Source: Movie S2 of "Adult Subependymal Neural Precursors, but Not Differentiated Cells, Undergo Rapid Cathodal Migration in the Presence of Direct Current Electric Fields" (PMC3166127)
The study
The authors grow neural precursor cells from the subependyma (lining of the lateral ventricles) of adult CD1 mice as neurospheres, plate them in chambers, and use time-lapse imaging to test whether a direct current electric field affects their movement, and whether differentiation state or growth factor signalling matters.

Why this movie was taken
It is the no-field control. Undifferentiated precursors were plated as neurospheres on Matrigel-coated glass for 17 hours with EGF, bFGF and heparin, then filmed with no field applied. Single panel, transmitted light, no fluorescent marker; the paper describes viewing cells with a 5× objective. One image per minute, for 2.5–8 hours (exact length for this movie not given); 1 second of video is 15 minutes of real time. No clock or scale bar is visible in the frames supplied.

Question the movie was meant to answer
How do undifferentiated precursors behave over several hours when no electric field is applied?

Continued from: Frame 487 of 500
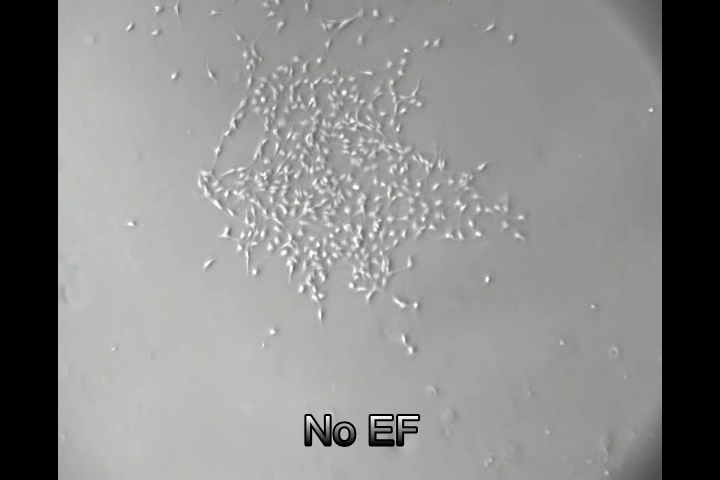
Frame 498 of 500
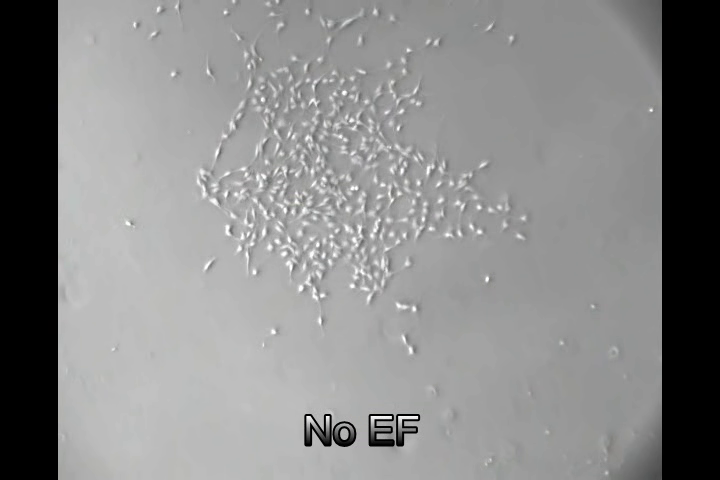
One interior precursor very probably completes division. The bright cell that had been round for about half an hour, and had just elongated, becomes two-lobed early in this interval and then stays as two bright, equal-looking bodies side by side. Rounding, elongation and splitting in place fit mitosis and cytokinesis far better than the poor attachment or death I had kept open, and match the earlier probable divisions at the left edge and lower margin. These cells thus still proliferate late in the recording, as EGF and bFGF should allow. With no nuclear label, this remains a judgement from shape.

Around it the precursors still share no direction. The upper-left strand persists, probably under tension, while cells along the upper-right projection separate. A branched cell at the lower-left edge pulls in its process and becomes compact, whereas the cell below the lower margin edges outward. Other outliers shift only slightly. Without a field, then, the cells remain motile through local exploration and changing contacts, while the colony as a whole does not travel.

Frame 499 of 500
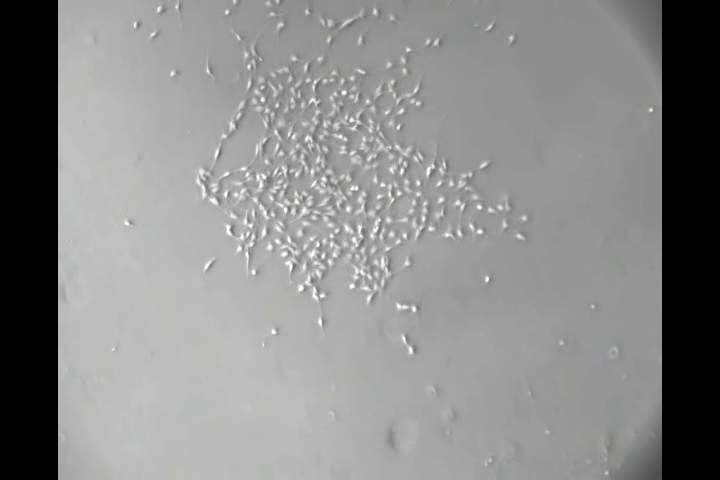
The precursors do not visibly move or change contacts over this single step of about a minute. The two bright bodies that probably came from the interior division still lie side by side. The upper-left strand holds, and the cell below the lower margin keeps its fine process back to the colony. The outlying pairs stay joined. As in the earlier quiet steps, adhesions probably hold the bodies for minutes while any smaller protrusive activity goes unresolved at this magnification.

The "No EF" caption disappears here, but nothing in the cells suggests that a field has been switched on. The area it covered shows open matrix with no obvious attached precursors, so the colony had not spread unseen beneath it. The step adds nothing new about direction, and the earlier picture stands: individual cells explore locally while the colony as a whole stays in place.

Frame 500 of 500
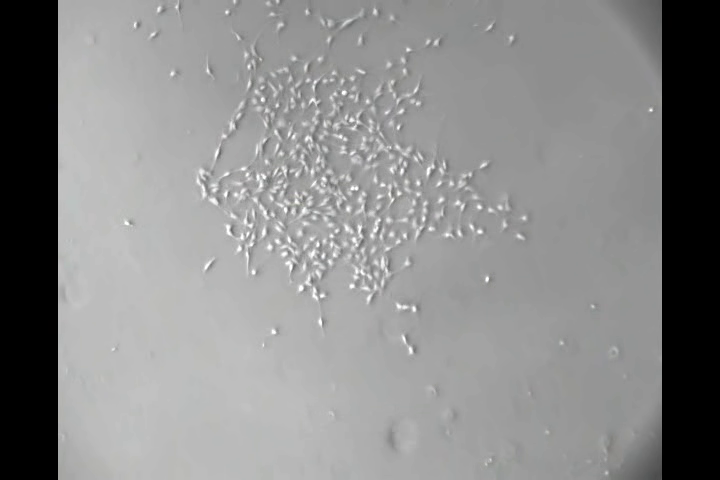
The last frame repeats the image before it, so it adds no new moment of the precursors' behaviour. The two probable daughters, the upper-left strand and the cell below the lower margin are as they were.

The movie ends with the colony where it began, though looser and more net-like, after about five hours, since only three frames in five carry a new one-minute image. Without a field these undifferentiated precursors are motile, and increasingly so: a typical cell's net shift was about 0.4 body lengths in the first hour and about one in the last. Yet their headings cancel. Averaged over all tracked cells, net movement stays within about two standard errors of zero in every hour once a small early stage drift is removed. Strands mostly formed and failed, and longer runs pointed different ways, with one cell leaving the field as another came inward. Probably each cell polarises for a while from its own protrusions and contacts, with no outside cue to align it with others. Unstimulated precursors of this kind also moved without direction in a later study that tracked single cells (PMC4413998). That is the baseline for judging a field's effect.

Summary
Undifferentiated neural precursors probably move by gripping Matrigel, extending actin-driven protrusions and pulling the body along. Times assume one new image per minute; two frames in five are repeats, so the 500 frames span about 5 h. At the start, a few hundred mostly rounded cells form a loose colony. Over the first 1.5 h they exchange neighbours, and a strand at the lower margin thins to a thread, thickens and then breaks, as expected if adhesions are temporary. From about 1.5 to 2.3 h, margin cells round up and some re-extend. Motility rises throughout: a typical cell's net shift is about 0.4 body lengths in the first hour and about one in the last. Longer runs follow: one cell leaves the upper right margin at about 2.5 h, joins a neighbour by 3.4 h and moves out of the field with it, while a separate outlier travels toward the colony. A bipolar cell slides along its own processes before rounding by 4.1 h. From about 3.6 h the colony becomes more net-like, with an upper-left strand that lasts to the end. At least four cells probably divide: one at the left edge in the first half hour, two at the lower margin at about 0.8 and 1.6 h, and one in the interior at 4.9 h, after about half an hour of rounding. The colony thins and opens, but most of it remains where it began.

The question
Without a field, the precursors are motile but do not migrate together. They explore locally, change shape, make and break contacts and sometimes run for an hour or more, in different directions. Frames 1, 192, 279, 434 and 500 show changing arrangements around a colony that stays in place. Tracking about 220 to 250 cells in each hour, after removing a small upward stage drift in the first two hours, gives no consistent net direction: headings of the moving cells largely cancel (mean vector 0.03 to 0.17, where 1 is perfect alignment). The same measure reaches 0.92 to 0.96 in the companion movie with a field on. Crowding breaks many tracks, so a very weak bias could still be missed. A later study also found non-directed movement in unstimulated precursors of this kind (PMC4413998).

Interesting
1. The isolated bipolar cell looked nearly fixed at first, yet its small slips add up to a one-way run of about nine body lengths (frames 1, 192, 279, 434). A stable process may guide the body and preserve polarity. I am confident of the movement, not of its mechanism. Label nuclei and actin, and inhibit myosin II.

2. The cells become steadily more motile over the recording, with no field and no change of direction. They may be recovering from being moved to the microscope, still settling onto Matrigel, or freed as contacts loosen. I am confident of the rise, not of its cause. Film after a longer rest on the stage, and compare crowded with isolated cells.

3. Outlying cells above the colony increase from about 8 to about 20 (frames 1, 434, 500). Tracks show both sources: some leave the colony's upper margin, and several enter from beyond the field. Division may add a few. I am fairly sure of both routes, less so of their shares. Film a wider field with nuclear labels and track lineages.

